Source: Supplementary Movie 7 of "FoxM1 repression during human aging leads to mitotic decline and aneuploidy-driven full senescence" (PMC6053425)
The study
The authors film cell division in human skin (dermal) fibroblasts from donors of different ages and from an 8-year-old child with Hutchison-Gilford progeria syndrome, a premature ageing disease. They also test what the transcription factor FoxM1 does in these cells, by lowering it or by adding a constitutively active form (FoxM1-dNdK).

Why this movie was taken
It shows a progeria fibroblast carrying the empty vector, the control for progeria cells given FoxM1-dNdK. Green is H2B-GFP, which marks chromatin; red is α-tubulin-mCherry, which marks microtubules. Single panel, live spinning-disk confocal; each frame is a maximum-intensity projection of a z-stack covering the whole cell, one every 90 s. The clock is min:sec. The first frame reads "00:0-270", apparently 270 s before time zero, and the last reads 70:30. What time zero marks is not stated. No scale bar is visible in the frames supplied.

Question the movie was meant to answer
How does a progeria fibroblast without added FoxM1 go through division, in the timing and behaviour of its chromosomes and spindle?

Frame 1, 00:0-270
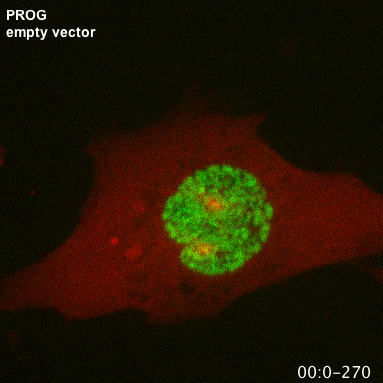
This progeria fibroblast is in late prophase, preparing to divide with its nuclear envelope probably still intact. H2B-GFP shows chromatin already condensed into thick, separate clumps, many against a sharp nuclear edge, and diffuse tubulin is still partly excluded from the nucleus. α-Tubulin-mCherry marks two asters over the nucleus, with fine microtubules radiating from them, most likely duplicated centrosomes that have separated but are not yet at opposite sides; the projection cannot say whether they lie above or below it. One sits in a notch in the nuclear outline, which could be an indentation made by the centrosome and its microtubules or the lobulation known from progeria nuclei. Elsewhere tubulin is mostly diffuse, without a clear interphase network, but a few compact tubulin spots lie in the cytoplasm beside the nucleus. They are separate from both asters, so they are probably not the centrosomes that will form the poles; aggregates, vesicles or an old midbody remnant are possible. The cell is still spread, with long extensions.

Normally, envelope breakdown lets microtubules capture kinetochores, chromosomes align, and the spindle checkpoint holds anaphase until all are attached. Sister chromatids then separate and cytokinesis splits the cell. FoxM1 drives transcription of many G2/M genes needed for this, and progeria cells make the farnesylated lamin A variant progerin, which disturbs the nuclear lamina. Without added FoxM1, this control will show how long each step takes and whether chromosomes align and segregate cleanly.

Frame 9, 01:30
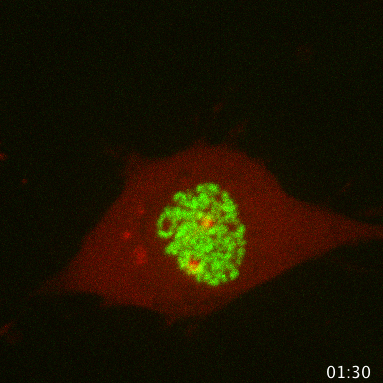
The fibroblast has broken down its nuclear envelope and entered prometaphase: NEB is marked at 00:00, so the clock counts from that event and this is 90 s later. Condensed chromosomes are no longer held against a smooth nuclear edge. They draw into a smaller, ragged mass of separate, brighter rods and loops, and diffuse tubulin now seems to fill the gaps between them. Known causes of such breakdown are Cdk1-driven disassembly of lamina and pores, plus tearing and compaction by microtubules and actomyosin; this movie cannot separate them.

The two centrosomal tubulin foci sharpen, probably as they nucleate more microtubules, but they have hardly moved apart in projection and no bipolar spindle is visible. The notch had largely closed before NEB, which weakens a fixed progeria lobulation, though nuclear rotation could have hidden it. Meanwhile the cell pulls in its margins, leaving thin tubulin-containing strands, as mitotic rounding begins.

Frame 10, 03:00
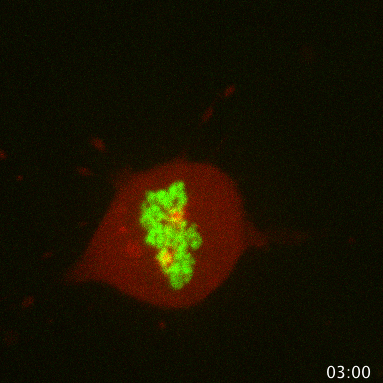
The chromosomes are being gathered around the two spindle poles in early prometaphase, but they have not aligned. In 90 s the chromatin mass narrows markedly, its outer loops and rods draw inward, and it becomes elongated along the line joining the poles. This is not a metaphase plate, which would lie across that line; chromosomes also extend past both poles. Microtubules capturing kinetochores, with dynein pulling poleward, probably do much of this, although the mass could also be tilting as the cell grows taller. Both tubulin foci now sit in notches on opposite flanks of the mass, and a band of tubulin joins them for the first time. The fibroblast has therefore begun a short bipolar spindle between its two centrosomes, although their projected separation is essentially unchanged, so lengthening may be lagging or occurring in depth.

Rounding is fast: the fibroblast collapses its broad extension on one side, shifting body and chromosomes the other way, and leaves tubulin-containing swellings, probably along retraction fibres. In other cells, RhoA-driven cortical tension and adhesion loss drive this, making room for the spindle.

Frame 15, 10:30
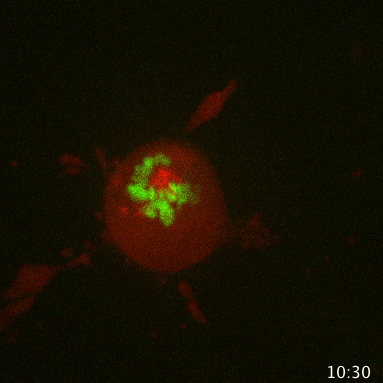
The fibroblast is still in prometaphase 10.5 min after NEB: it has rounded up, but no plate is visible. Its chromosomes loosen from the compact mass into separately visible rods, probably as microtubules sort them, and by 10:30 those in view form an open arc around one pole. Many are probably no longer in view, because the H2B-GFP signal falls by more than half between 03:00 and 10:30, far more than compaction should cause, as the cell rounds up and carries its spindle partly out of the imaged depth. The arc is therefore not reliable evidence of the whole arrangement. The visible pole's tubulin focus broadens into an aster-like patch, consistent with continuing microtubule nucleation. The other focus stays visible among the chromosomes until about 06:00, then is no longer distinct.

The band joining the poles at 03:00 favours a bipolar spindle that is tilting, so that we look partly along its axis, with chromosomes in the ring-like arrangement known from other prometaphase cells. Poles that have drawn together into a near-monopolar array are not excluded. The compact cytoplasmic tubulin spots persist beside the chromosomes and move with the cell. The delay is not yet clearly abnormal. Rounding slows after about 06:00, while swellings along the retraction fibres enlarge, probably filled by cytoplasm.

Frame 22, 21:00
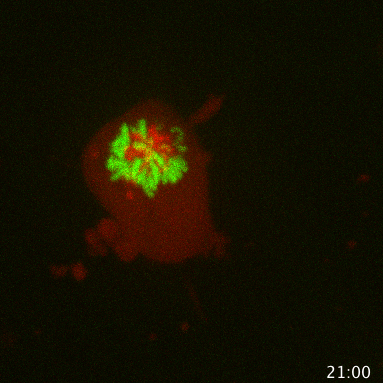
The fibroblast is still in prometaphase 21 min after NEB, its chromosomes arranged as a rosette with many rods radiating from a central tubulin array. That array broadens and sends streaks between the rods, as expected if microtubules hold kinetochores inward while chromokinesins push arms outward. Much more chromatin appears abruptly at 13:30, filling the rosette, then drops by about half by 18:00 and partly returns by 21:00. Such swings are too fast for real gain or loss, so chromosomes are moving in and out of the imaged depth, and the open arc at 10:30 was probably only part of this rosette.

The rosette fits a bipolar spindle seen end-on, or a near-monopolar array; rosettes are typical of prometaphase (PMC5832872), so it does not by itself show a plate. A small tubulin focus just outside the chromatin is one of the compact cytoplasmic spots already present before NEB, apart from both asters, so it is not a second pole or a fragment shed by this spindle. No sister separation is seen; the checkpoint is probably still active, though this duration alone is not clearly abnormal.

The cell loses its even roundness: a bleb comes and goes near the chromosomes, others cluster at the far end, and the chromosome-containing side bulges, suggesting uneven cortical tension. Several retraction-fibre swellings shrink or disappear, probably partly drawn back into the cell.

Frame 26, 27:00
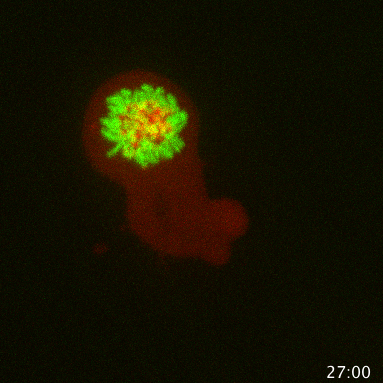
The fibroblast is still held before anaphase 27 min after NEB, its chromosomes now in a nearly complete radial rosette around the spindle microtubules, with no sign of sister separation. The rosette looks broken until 24:00, then is complete and brighter at 25:30, just as most of the swellings and fibres near the substrate vanish. The imaged z-range has therefore probably moved upward, so this is not sudden congression. Chromatin and tubulin also overlap in the centre, where tubulin is strongest. This fits a bipolar spindle seen end-on, either still in a prometaphase rosette or with a plate forming; the projection cannot tell these apart. A near-monopolar array remains possible, since no second pole can be identified. The compact cytoplasmic tubulin spot beside the chromosomes is still there, though faint at 27:00, and is not a candidate pole.

The chromosome-containing part of the cell rounds evenly, while the far part narrows below it and pushes out large blebs by 27:00. This waist is not cytokinesis, because the chromosomes have not divided; uneven actomyosin tension is probably squeezing cytoplasm toward weaker cortex.

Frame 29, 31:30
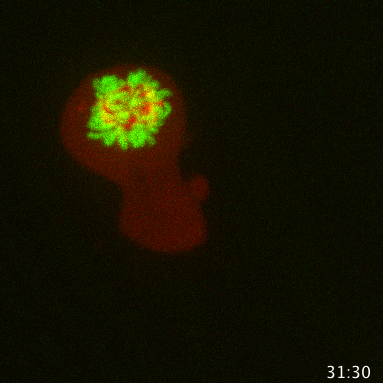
The fibroblast is still before anaphase 31.5 min after NEB, but its spindle microtubules are rearranging inside the rosette. Tubulin breaks from a broad central patch into several streaks and patches around it, so the centre loses much of its excess of tubulin, while the share of chromatin in the centre hardly changes. This fits an end-on bipolar spindle beginning to tilt, so that its poles no longer lie over each other, with kinetochore-fibre bundles showing through gaps. The lack of one dominant central focus also allows a disorganised or multipolar array. Sisters parting in depth could be hidden in projection, yet the rosette's nearly constant width and outward-pointing arms argue against anaphase.

Two of the cytoplasmic tubulin spots known from before NEB are in view: one, faint, near the cortex beside the chromosomes, the other on the side facing the waist until 30:00, after which it is lost from view. They are small clusters or vesicle-like bodies carried with the cell rather than pole fragments.

The large blebs retract by 28:30, the far part shortens, and a new bleb forms near the waist, so actomyosin tension remains uneven, still without cytokinesis.

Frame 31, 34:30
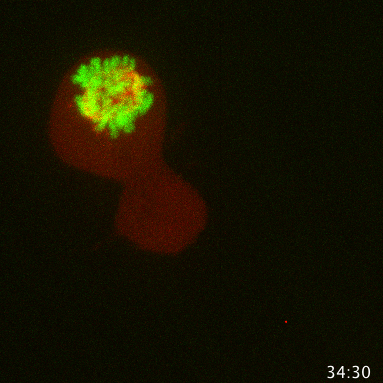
The fibroblast is still before anaphase 34.5 min after NEB, but its spindle microtubules now look more two-sided. The scattered tubulin streaks inside the rosette give way to two broader patches on opposite flanks of the chromatin, the one farther from the waist brightening first, while only weak streaks remain in the centre. Chromosome arms stay most exposed between these flanks. This probably reflects a bipolar spindle tilting away from the end-on view, which would weaken the monopolar reading and continues the loss of central tubulin begun by 31:30. The tilt is partial, because the chromatin is still seen as a broad disc rather than an edge-on plate. A multipolar array remains possible, because neither patch narrows to a clear pole. The faint cytoplasmic spot near the cortex persists outside the spindle. The chromatin stays one connected mass of similar width, with no visible sister separation.

The rosette lies off-centre, close to the cortex opposite the waist, and it moves together with its surrounding lobe away from the far part of the cell. The bleb near the waist shrinks to a faint, apparently detached spot and then disappears. The waist narrows slightly, probably still through uneven actomyosin tension rather than cytokinesis.

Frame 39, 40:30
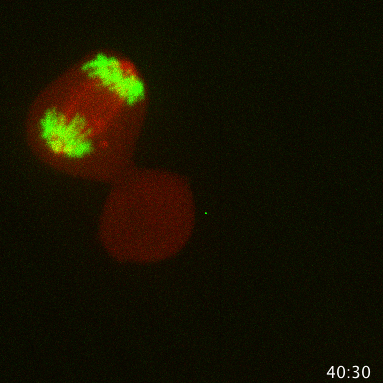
The fibroblast enters anaphase at 37:30 (marked ANA), 37.5 min after NEB, and pulls its sister chromatids into two sets. The checkpoint was presumably satisfied just before, letting APC/C trigger separase to cut cohesin. The chromatin first tightens into a smoother disc at 37:30. By 39:00 it has split, with chromatid arms trailing inward, and by 40:30 a wide gap separates the sets. The two tubulin patches on opposite flanks were therefore the poles, which rules against the monopolar reading and makes a multipolar division unlikely.

Tubulin fibres now span the gap as a forming central spindle, and the lobe lengthens along the spindle axis, consistent with anaphase B, though spindle tilt also affects the apparent separation. No lagging chromosome or bridge is resolved at 40:30. A small tubulin focus lies beside the set nearer the waist. It is probably one of the cytoplasmic spots present since before NEB, coming back into view as the spindle moves off it, although none of the waist-side spots could be followed cleanly from 31:30.

No cleavage furrow is evident between the sets. The narrowing waist lies outside the spindle midzone, leaving the rounded far part without chromosomes.

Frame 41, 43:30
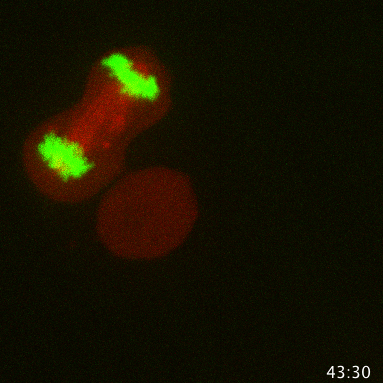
The fibroblast begins cytokinesis 6 min after anaphase onset, with a cleavage furrow cutting in between its chromatid sets. Anaphase B continues: the sets move about 40% farther apart, mostly by 42:00, and trailing arms draw in as each set compacts. No bridge or laggard is resolved. The lobe's flanks are nearly straight at 42:00 and indented on both sides by 43:30. Tubulin fades at the outer pole but thickens in the midzone, where the central spindle is known to direct RhoA and a contractile actomyosin ring.

A bleb beyond the outer set at 42:00 has merged by 43:30 into a broad cap, giving that set room. Polar blebs relieve cortical pressure in other dividing cells. The small tubulin focus stays put while the chromosomes move past it, so it is probably not attached to a pole.

The waist is no longer visible, and a narrow gap now separates the chromosome-free part. It has either pinched off, probably as a cytoplast, or remains joined by a thread outside the imaged depth.

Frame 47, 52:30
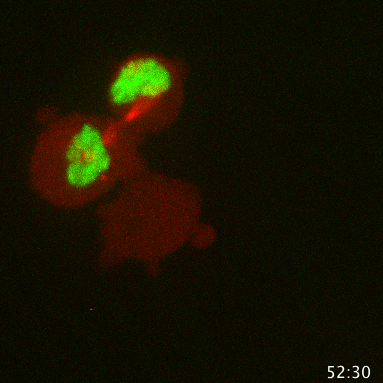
The fibroblast completes furrow ingression and enters telophase, 15 min after anaphase onset. The furrow closes most of the way by 48:00, squeezing the broad central spindle into a bright bundle that narrows to a thread by 49:30, as expected for an early midbody. The thread looks broken at 51:00, but faint tubulin spans it again at 52:30, so it probably dipped out of the imaged depth; this is not evidence of abscission, which usually takes much longer.

The chromatin sets stop separating and draw slightly closer. They pivot and broaden into smoother, mottled masses, consistent with decondensation and nuclear reassembly, though neither lamina nor envelope is labelled. No chromatin bridge or separate fragment is resolved. The daughter nearer the chromosome-free part keeps the small tubulin focus beside its chromatin.

The chromosome-free part blebs and turns angular, so its cortex remains contractile. By 52:30 it appears to touch or join that daughter, which weakens my pinched-off reading, although projected overlap remains possible.

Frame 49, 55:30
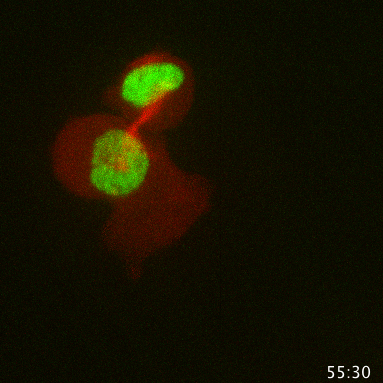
The daughters remain linked by a midbody bundle 18 min after anaphase onset while their nuclei re-form. α-Tubulin runs unbroken between them at 54:00 and 55:30, supporting the reading that the earlier gap was not abscission.

The chromatin of the daughter nearer the chromosome-free part changes from a notched bean at 54:00 to a broad, rounder, dimmer and evenly textured mass. Decondensation and swelling by nuclear import through a rebuilt envelope probably contribute, but so abrupt a change suggests the disc also turned to face us. The tubulin patch at its centre probably marks the polar or centrosomal microtubules, which commonly sit in the hollow of a telophase nucleus. The sister stays compact, bright and kidney-shaped, probably viewed more edge-on. No chromatin bridge or micronucleus is resolved.

The chromosome-free part retracts its rounded blebs and broadly joins its neighbouring daughter in projection. My pinched-off reading now looks unlikely: it was probably a connected lobe, now being reabsorbed or respreading, though overlap is not excluded.

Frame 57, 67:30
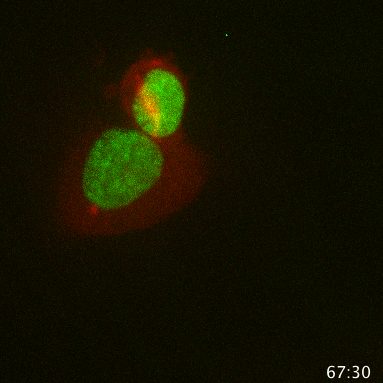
The daughters exit mitosis and build interphase nuclei, 30 min after anaphase onset, but spread unequally. The daughter that joined the chromosome-free part flattens into one continuous cell by about 60:00, its nucleus moving toward that former lobe, so my pinched-off reading was wrong. Its nucleus grows by roughly half in projected area, dims and smooths, probably through decondensation, import and flattening. The sister stays rounded and blebs, its chromatin brighter and more compact. The two nuclei give summed H2B-GFP within about 10% of each other from 55:30 to 63:00, which argues against grossly unequal DNA, although a projection is not a volume. The spindle was tilted before anaphase, so the sister may have been left higher above the substrate and be late to re-adhere; in other cells, tilted spindles accompany unequal respreading (PMC7614879).

The nuclei draw close as the midbody bundle shortens, and no exposed bundle remains from 63:00. Tubulin still crosses the sister's nucleus, so the bundle may be hidden; abscission is not shown. At 57:00 the bundle ran into the central patch on the larger nucleus, so that patch was probably partly midbody microtubules, not just polar ones; it fades. The small tubulin focus followed beside this chromatin since anaphase now sits at the edge of the nucleus opposite the sister. Because it did not travel with a pole, it is probably a cytoplasmic spot inherited by this daughter rather than its centrosome.

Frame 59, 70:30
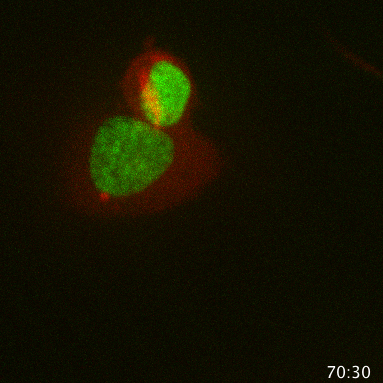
The daughters continue leaving mitosis 33 min after anaphase onset, with little structural change. Tubulin in the sister still tapers to the contact between the cells, supporting a persistent, shortened midbody bundle; abscission is not shown. The larger daughter's small tubulin focus moves with its nucleus and abuts it by 70:30. That would suit a centrosome, but the spot's history through anaphase, when it moved with neither pole, makes an inherited cytoplasmic spot held near the nucleus more likely. The sister stays round, its cortex still contractile, as small blebs come and go at different sites. Its chromatin remains brighter and denser, in about half the projected area of the other nucleus. Both daughters shift together, so migration cannot be told from stage drift.

Overall, this progeria fibroblast took 37.5 min from NEB to anaphase, showed furrowing 6 min later, and split its chromatin into two nuclei without a resolved bridge, laggard or micronucleus. A one-chromosome error could still escape H2B-GFP. The study's single examples of a neonatal fibroblast and a progeria fibroblast given FoxM1-dNdK take 21 and 24 min, so this cell is slower than both, but one cell of each cannot show that low FoxM1 is the cause.

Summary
Mitosis works by condensing chromosomes, attaching them to a bipolar microtubule spindle, and holding anaphase until the checkpoint is satisfied. This progeria fibroblast begins with condensed chromatin, two nearby asters and a few cytoplasmic tubulin spots (00:0-270). After NEB at 00:00 it rounds up within about 6 min, and a short tubulin band joins the poles by 03:00. Chromosomes then leave the imaged depth, so the open arc at 10:30 is incomplete; a rosette around the spindle is seen whole at 13:30 and from 25:30. Tubulin leaves the rosette's centre and resolves into two flanking patches by 34:30, as the end-on spindle tilts. Sister chromatids begin separating at 37:30, confirming bipolarity. Anaphase B and a central spindle follow by 40:30, furrowing by 43:30, and an early midbody by 49:30. Nuclei decondense from about 52:30.

Meanwhile uneven cortical tension, probably actomyosin, squeezes out a chromosome-free lobe, which one daughter takes back by about 60:00. That daughter spreads, with a large, dim nucleus, while its sister stays round, blebbing and compact at 70:30. Abscission is not shown.

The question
The movie answers partly. It times this one division clearly: NEB to anaphase 37.5 min, furrowing visible 6 min after anaphase onset, and a thin midbody 12 min after it (frames 00:00, 37:30, 43:30, 49:30). The study's own description calls this a chromosome alignment delay with a mispositioned spindle. The frames fit that: no edge-on plate is seen before anaphase, and the spindle is viewed largely end-on until about 31:30. But the tilt and missing depth hide when alignment is complete. A rosette alone is not abnormal: the study's neonatal fibroblast also shows one (04:30 to 12:00), then turns its plate edge-on by 15:00 and enters anaphase at 21:00. Its progeria fibroblast given FoxM1-dNdK has an edge-on plate by 15:00 and anaphase at 24:00. This cell is slower than both, yet single cells cannot prove that low FoxM1 is the cause. Two chromatin masses separate without a resolved laggard, bridge or micronucleus (40:30 to 70:30), although single-chromosome errors could escape H2B-GFP.

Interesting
First, the cell forms a waist and chromosome-free lobe before anaphase (27:00 to 40:30), outside the spindle midzone. This could mean poorly balanced cortical contractility or weak coupling between spindle position and cortex. I am confident of the shape, unsure of the cause. Image myosin II and active RhoA, and count such waists in control, progeria and FoxM1-dNdK cells.

Second, the daughters differ: one nucleus has about twice the projected area and dimmer chromatin at 70:30. Summed H2B-GFP is within about 10% between them from 55:30 to 63:00, so grossly unequal DNA is unlikely. A tilted spindle that left the sister above the substrate, late to re-adhere, is a good candidate; tilted spindles accompany unequal respreading in Ras-expressing epithelial cells (PMC7614879). The study's elderly fibroblast with a mispositioned spindle is likewise labelled as re-adhering asynchronously. Image the side view, measure three-dimensional volume, and follow both daughters longer.

Third, cytoplasmic tubulin spots are present before NEB, apart from both asters. One is followed to 30:00, and a matching one from 40:30 to the end, when it sits by a daughter nucleus; neither moved with a pole. They are probably aggregates, vesicles or a midbody remnant, not pole fragments; the gap between leaves the identity probable, not proven. Label centrin, pericentrin and a lysosome or midbody marker.

